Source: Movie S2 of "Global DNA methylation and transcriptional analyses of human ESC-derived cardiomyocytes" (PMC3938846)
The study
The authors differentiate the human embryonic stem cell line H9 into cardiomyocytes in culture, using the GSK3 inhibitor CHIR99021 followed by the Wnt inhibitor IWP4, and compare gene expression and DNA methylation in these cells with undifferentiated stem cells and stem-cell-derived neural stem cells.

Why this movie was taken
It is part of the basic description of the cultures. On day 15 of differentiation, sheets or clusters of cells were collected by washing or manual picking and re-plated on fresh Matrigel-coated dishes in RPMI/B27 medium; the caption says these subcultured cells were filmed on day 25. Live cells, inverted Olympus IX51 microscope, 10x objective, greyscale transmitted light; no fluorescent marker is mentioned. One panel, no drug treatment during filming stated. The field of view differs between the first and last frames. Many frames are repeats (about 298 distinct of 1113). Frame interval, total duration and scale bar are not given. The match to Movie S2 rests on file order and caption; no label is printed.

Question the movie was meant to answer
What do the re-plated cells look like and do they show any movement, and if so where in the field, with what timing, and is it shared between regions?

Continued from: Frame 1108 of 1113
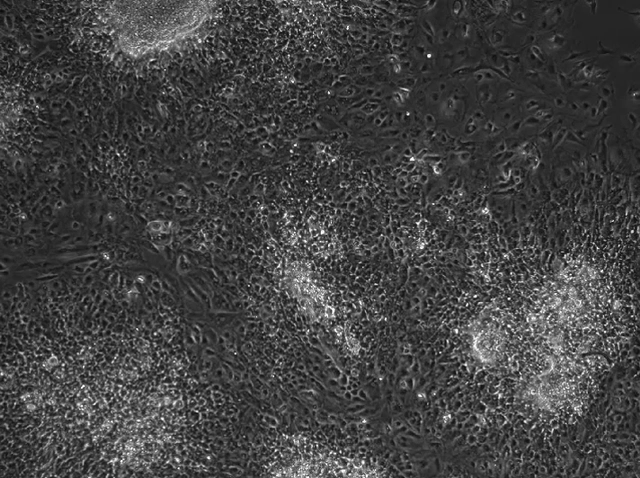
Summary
Replated day-25 cultures derived from H9 cells form thick mounds joined by crowded outgrowths, probably because clumps attached and their cells grew outward. These mounds beat. In each steady view they are drawn inward, hold for some 15-25 frames and return, with shifts of about 1% of a mound's width. In stem-cell-derived cardiomyocytes generally, each action potential admits calcium, sarcomeres shorten, and gap junctions can pass excitation to neighbours; only the shortening is visible here. Frame numbers stand in for time, as the interval is unknown.

The first region beats from about frames 5, 86 and 168; the dish then moves. The second is steady by 283 and beats from about 342 and 432. The third beats from about 696 and 778, and the fourth from about 968 and 1064. Contracted postures caught near 267, 623-633 and 881-893, around stage movements, fit the same rhythm. Large displacements at 195-283, 491-557, 571-645, 825-881 and 897-905 are stage movement.

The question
The movie answers most of it. Appearance: mounds, crowded small cells, flat or aligned cells and near-bare areas. Movement: yes, repeated contraction and relaxation. Where: mounds and crowded outgrowths move most; flat zones, elongated streams and bare areas move several times less or not at all. Timing: each beat lasts roughly 30-40 frames, and directly timed cycles are 81 and 82 frames in the first region, 90 in the second, 82 in the third and 96 in the fourth, a modest slowing. Sharing: within each view all the main mounds join every beat, mostly starting within about eight frames. Regions were filmed in turn, so a single rhythm across the whole dish is likely from the fitting intervals, and from structures that appear in two views, but is not proved. Rate in beats per minute cannot be given. The companion 20x movie of subcultured cells shows the same kind of repeated pulse.

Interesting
1. Mounds start in a repeatable order: the core-and-halo mound leads the third region and the small side mound leads the fourth, while the lobed mass reaches half its shift about 16-20 frames after its side mound in four beats. This could be conduction delay or slower shortening of a large clump. The lag is clear, its cause unknown. Voltage or calcium imaging together with motion tracking would separate these.

2. Bands of flat or elongated cells separate beating territories yet do not break the shared rhythm. They move little, so they are probably poor in contractile cells. Coupled fibroblast-like cells slow conduction in rat strands [PMC7113375], so the band may slow the impulse by less than I can resolve, or excitation may go round it. Optical mapping, followed by troponin T and vimentin staining, would test it.

3. The ring with a darker, finely textured interior shifts early in each beat and recovers before its neighbours, while the sheet outside it barely moves. This favours contractile cells in its wall or in the attached cluster over a passive epithelial cyst. Confidence is high that it moves with the beat, low on its identity. Optical sections stained for troponin T and E-cadherin would test this.

